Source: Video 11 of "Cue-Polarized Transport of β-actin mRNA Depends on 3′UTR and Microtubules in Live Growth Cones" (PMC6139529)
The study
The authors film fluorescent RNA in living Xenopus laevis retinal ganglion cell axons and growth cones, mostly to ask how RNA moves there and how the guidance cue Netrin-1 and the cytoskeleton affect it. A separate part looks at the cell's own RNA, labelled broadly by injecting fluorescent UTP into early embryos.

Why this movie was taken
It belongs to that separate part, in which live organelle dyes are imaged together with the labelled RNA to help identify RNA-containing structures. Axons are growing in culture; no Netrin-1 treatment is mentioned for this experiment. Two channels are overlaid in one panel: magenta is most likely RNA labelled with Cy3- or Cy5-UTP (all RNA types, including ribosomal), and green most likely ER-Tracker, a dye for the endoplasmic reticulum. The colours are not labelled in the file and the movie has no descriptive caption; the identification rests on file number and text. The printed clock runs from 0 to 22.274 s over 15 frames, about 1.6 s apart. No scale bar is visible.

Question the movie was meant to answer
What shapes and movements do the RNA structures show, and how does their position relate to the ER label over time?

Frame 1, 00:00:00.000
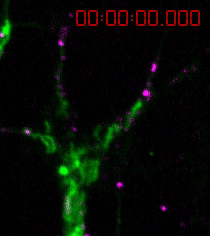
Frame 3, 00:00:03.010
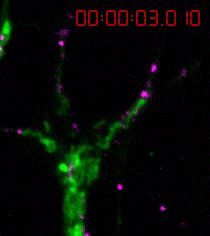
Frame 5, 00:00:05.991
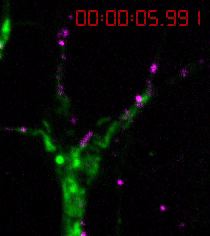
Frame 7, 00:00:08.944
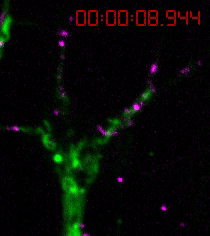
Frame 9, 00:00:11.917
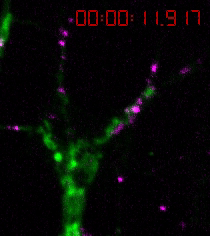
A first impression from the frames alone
One stopping site at an apparent fork loses its RNA and is refilled by other RNA, with ER moving in between. Seen: the bright RNA punctum starts at this place (frames 1-3) and leaves toward the growth cone (frames 4-6). ER extends there by about frame 8 and becomes almost fixed. A small RNA punctum arrives around frame 11 and a broad cluster by frame 13, which stays to the end, close to where the first punctum began. The faint RNA-bearing process further out, traced back, points to about this place. The notes called it a possible crowded bend and did not link the starting and final occupants. Inference: the fork may be a reusable docking site whose RNA exchanges within about 20 s while ER settles there. Known: docked RNA has been associated with branch sites in retinal axons. A narrowing could also trap passing cargo.

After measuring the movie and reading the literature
RNA leaves a fork; RNA later returns
In one branch of one growing frog nerve tip, a bright RNA particle left a likely fork and about 10 to 12 seconds later a larger RNA cluster settled at almost the same spot, but a single event cannot show whether the fork is a docking place, and the longest RNA stop was at another spot nearby.

The deciding tests cannot be run on this material: there is no membrane label, the two RNA bodies carry the same dye, and there is one refill at one site. The docking reading therefore stays open, and the result is a single described event.

The observation holds. On the right-hand branch a bright RNA punctum sits at a likely fork for three frames, then leaves toward the growth cone. RNA there falls from about 10.5k to 0.9k units by 7.5 s, rises to 5k at 14.9 s and to 14-15k from 17.8 s, while fixed spots stay put. The new cluster is centred about 0.3 um from the first punctum. ER moves in meanwhile and stays, slipping back slightly. The outer process points at this place across a dim gap; a crossing fibre is not excluded.

The first reader missed the likely source of the refill. The RNA worm enters this branch and by frame 11 reaches the punctum, parked 1.9 um short of the fork. At frame 12 they form one mass; at frame 13 there is a large fork cluster and a body moving back. Position and speed favour the worm having gone on to the fork. Shape favours the reverse, and intensity fits both. 'Other RNA' is thus probable, not shown, for the main cluster.

Is the fork special? One measurement speaks for it: it is the only place in the branch that empties and refills in all 9 of 9 settings. Against: the longest stop, at least 8.9 s, is elsewhere, and the fork stays of 3.0 and 4.4 s are cut off by the movie and do not reach the >10 s criterion of Wong 2017. Movie S9 does not settle it. None of 5 bright RNA visits at its fork or crossing lasted over 10 s, but with dimmer RNA included 1 of 7 to 1 of 10 did. Bright long stops occurred at 2 of 3 mitochondrial places. I therefore claim only that ordinary traffic, with an end-stop or unseen organelle, is sufficient.

The paper uses this movie to show that worms are not ER-labelled. Fig S4B, by eye, ends at frame 10, before the refill; Figs S3 and S5 show other cells. Worm condensation and splitting is already shown in vivo in Fig 8, and docking at branch sites in Wong 2017, the nearest known paper. What is left is one unreported worm-granule encounter, of modest interest.

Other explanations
1. Reusable fork docking site (first reader), about 20%. For: reoccupation within about 0.3 um; the only site with a full empty-refill cycle, 9 of 9 settings; published docking at branch bases. Against: 1 refill only; longest stop 1.9 um away; stays of 3.0 and 4.4 s, both cut off by the movie, do not reach the >10 s criterion of Wong 2017, so docking is untested rather than excluded.
2. The original punctum returns, so there is no new main occupant (25% as an identity account, compatible with the best explanation). For: identity lost at frame 12; intensity and shape allow it. Against: nearest position and worm speed.
3. Physical end-stop or narrowing at the fork, about 35% as the local cause and compatible with the best explanation. For: the ER tip stops at the same place and only thin processes continue. Against: no membrane label, width not measured.
4. Unlabelled stationary organelle such as a mitochondrion, about 15% as the local cause. For: in S9 long bright stops lie in 2 of 3 mitochondrial places; the papers describe it. Against: the third shows none when bright (0 of 6); no mitochondrial label here.
5. Artefact, below 3%: fixed references steady, kymograph continuous. The last interval is 2.9 s and a few pixels saturate, so intensities are approximate.

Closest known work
Nearest: PMC5563073 (Wong 2017; opened, passages read). Same: Xenopus retinal axons, labelled endogenous RNA, granules docking >10 s at sites of branch emergence and entering branches, 40.8% of granules stationary per minute. Differs: in vivo, new protrusions, statistics against random positions; the passages read do not describe one occupant replacing another at a fork.
PMC6139529 (source; opened): worm arrival, condensation and fission in vivo; no parked granule or refilled fork described.
PMC6333918 (opened, passages read): RNA-bearing late endosomes often pause at mitochondria in the same axons; a general stopping-place rival.
PMC9804286 (opened, passages read): beta-actin mRNA docks at axonal actin patches while others pass the same patch; hippocampal neurons, single mRNA.
PMC6823667 (not opened; abstract seen): narrow geometry and crowding impede cargo.
Left as new: one in vitro instance of a worm and a parked granule meeting and separating, with the fork refilled within about 12 s.

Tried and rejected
- Drift, focus and splice: rejected.
- Intensity accounting to decide who refilled the site: not decisive, both identities balance.
- 'RNA empties and refills everywhere in this branch': rejected; the full cycle is at the fork in 9 of 9 settings and not stably elsewhere.
- 'In S9 RNA passes forks without stopping': my first-draft claim, withdrawn. It holds for bright bodies (0 of 5 visits over 10 s, threshold 130) but at thresholds 40-100 there is 1 long fork stay among 7-10 visits, and just distal of it 1-2 among 5-8 at thresholds 40-80. Lower thresholds may join dim separate particles; the fork may be a crossing of axons.
- 'Mitochondria explain S9 stops': narrowed. Bright stays over 10 s: 2 of 5 and 1 of 8 visits at two mitochondrial places, 0 of 6 at the third, 0 of 12 at two bare shaft windows. Some stays include drifting mitochondria.
- S2, S7, S8 and S10 only sampled; no stop statistics.
- Literature searches gave no closer match.

